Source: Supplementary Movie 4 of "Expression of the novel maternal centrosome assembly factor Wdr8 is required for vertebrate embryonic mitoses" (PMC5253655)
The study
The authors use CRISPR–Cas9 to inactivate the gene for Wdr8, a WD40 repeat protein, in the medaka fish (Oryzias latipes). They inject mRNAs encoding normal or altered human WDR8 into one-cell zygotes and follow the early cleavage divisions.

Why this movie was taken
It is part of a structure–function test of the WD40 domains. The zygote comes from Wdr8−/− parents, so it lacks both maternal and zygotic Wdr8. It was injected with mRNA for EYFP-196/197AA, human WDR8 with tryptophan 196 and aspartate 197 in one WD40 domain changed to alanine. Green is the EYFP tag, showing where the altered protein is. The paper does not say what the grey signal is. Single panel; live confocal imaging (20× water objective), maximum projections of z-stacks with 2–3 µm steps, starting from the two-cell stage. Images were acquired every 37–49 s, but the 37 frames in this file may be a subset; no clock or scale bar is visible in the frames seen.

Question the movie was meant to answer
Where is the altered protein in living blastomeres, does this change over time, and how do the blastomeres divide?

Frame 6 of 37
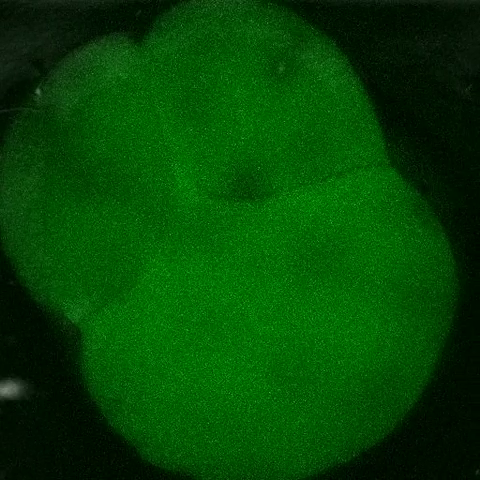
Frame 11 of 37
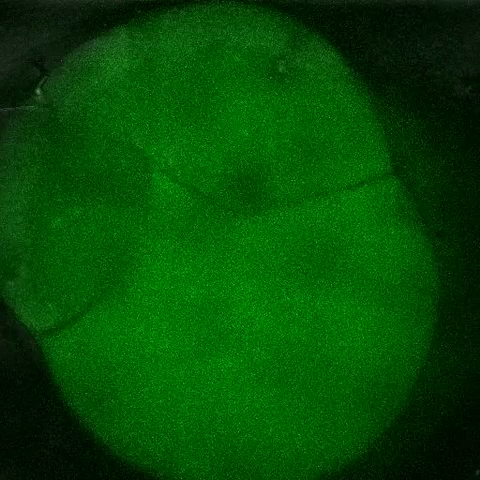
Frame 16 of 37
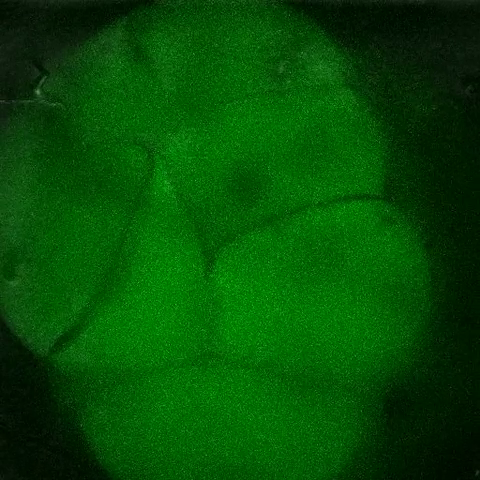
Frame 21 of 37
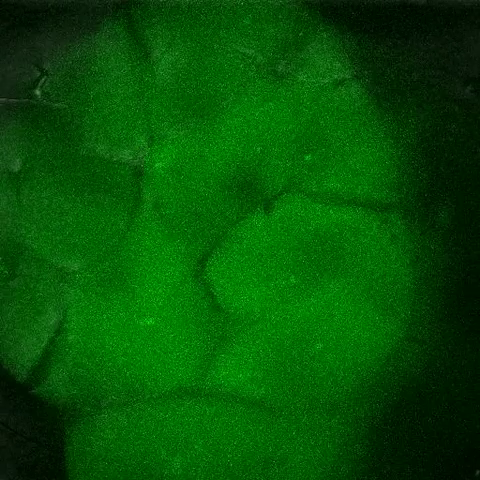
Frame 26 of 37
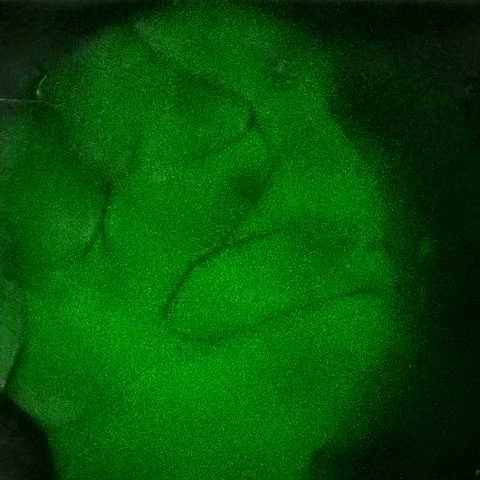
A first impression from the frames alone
T-shaped furrows do not match the two visible foci. Seen: at frames 11-13 the large blastomere shows two convincing, well-separated foci, but by frames 16-18 it is outlined into three domains. The furrow from the inner corner sets off a wedge that had no evident focus at frame 12. The transverse furrow passes much closer to the lower focus than to the midpoint between the two. By frames 20-21 the wedge has its own focus. Established: furrows normally form midway between spindle poles or between neighbouring asters. Inference: the embryo may contain microtubule-organizing asters that the altered protein does not mark, or furrows may form without a local spindle. Cell movement between frames 12 and 16 and hidden deep foci weaken the geometry.

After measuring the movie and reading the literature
Three-way cleavage probably follows faint spindle poles
In one mutant fish embryo, a large cell that skipped a division then cut itself into three with only two bright centrosome-like spots, but a faint third spot probably lay in the piece that seemed empty, which fits the scattered centrosomes already described for this mutant.

The decisive test, imaging microtubules and chromatin with the altered protein, cannot be run on this file. All that follows concerns one blastomere in one embryo.

The large blastomere cuts itself into three over frames 12-18. Its transverse furrow lies toward the lower of two bright foci: 0.62-0.95 along the line between them, depending on the frames paired, against 0.44-0.47 in one rescued blastomere. Frames are about 4-5 minutes apart and cells move, so the size of the offset is uncertain.

The claim that the wedge lacked a focus is not secure. Frame 12 has a third candidate in the future wedge, z 5.3, 8% above surround, with a weak partner in frame 11. Six interphase frames of the same region contain none as strong. Against it, two unpartnered peaks as strong occur in frame 1, and the null embryo expressing EGFP alone gives such peaks in 5 of 36 frames. I rate it about 75% likely to be real. Implanted spots of its contrast are found in only 15 of 120 trials, so a missing spot means little. One mitosis later, 3 of 3 domains contain foci.

History helps. The upper sister cleaved in frames 3-6; this cell did not, although it held a focus in frames 2-4. It probably entered the next mitosis with extra poles; that is inferred. The null embryo without any Wdr8 protein also makes a Y-shaped three-way furrow (1 of 1); sampled frames of the wild-type and rescued embryos do not show one.

Furrows cut among three or more unevenly marked poles is my preferred account, about 70%. Measurements against it: the furrows are not midway even with the third spot, and the point equidistant from the three lies 45 px from the T-junction. Movement, a fourth unseen pole, or an unmarked aster could explain this; none is tested.

The paper already reports multiple mutant foci, scattered pericentriolar material, multipolar spindles and failed second cleavages, dispersed centrosomes from the second cycle and 5-7 cells instead of 8 as the commonest pattern. In review the authors attributed furrow mispositioning to centrosome defects. Furrows between centrosomes without a spindle are known in medaka and Dictyostelium. What remains new is an unreported furrow-to-focus measurement in one cell, with no demonstrated mechanism.

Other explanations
1. Two poles only, with movement and 4-5 min sampling shifting the furrow. FOR: the fraction changes from 0.95 to 0.62 with the frames paired; C may be noise. AGAINST: two poles predict one furrow, and 3 of 3 domains later have foci. About 10% alone; movement certainly contributes to the offset.
2. A wedge MTOC with no mutant protein at all, or asters mispositioned in interphase. FOR: 105 of 120 C-like implants are missed, furrows do not fit A, B and C well (45 px), and the authors discuss abnormal interphase MTOC positioning. AGAINST: C, if real, removes the need. About 12%.
3. Furrow with no aster or spindle. FOR: nothing direct. AGAINST: foci in all three domains one mitosis later. About 3%.
4. T produced by overlapping cells in projection. FOR: depth is lost and the bottom domain leaves the frame. AGAINST: the vertical furrow ingresses from a notch and the transverse border deepens over frames 14-18. About 5%.

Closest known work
Nearest opened: PMC5253655 (source): same embryo, same phenotype and cause offered. What is left as new is only the furrow-to-focus measurement in one cell.
PMC10834446 (opened passages, medaka): achromosomal blastomeres with no spindle between two centrosomes still furrow between them; differs in having visible paired centrosomes.
PMC7349700 and PMC9016623 (opened passages, Dictyostelium multinucleate cells): furrows ingress at aster-free spaces with or without a spindle, branch and give irregular pieces; different organism.
PMC9528162 (abstract only): multipolar division in bovine zygotes.
PMC2686166 (abstract only): zebrafish Aurora B furrow defects.
Wühr et al. 2010 is known only through citations.

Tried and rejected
Claim that the wedge is focus-free in frame 12: not supported, because a candidate exists and C-like spots are mostly missed. Detector on the EGFP movies as a specificity control: 5 of 36 frames positive in Movie 3; unusable in Movie 2 (39 of 43 frames positive, cause not examined). Equidistant-point model from A, B, C: misses the T-junction by 45 px. Automated column minima for the Movie 1 furrow: unreliable, replaced by a straight-line search. Following B through frames 13-14: z only 3.7-4.2. Dense optical flow: not done, because dark out-of-focus shadows stay fixed while cells move. Later fading of the lower vertical furrow from frame 21: not resolved.

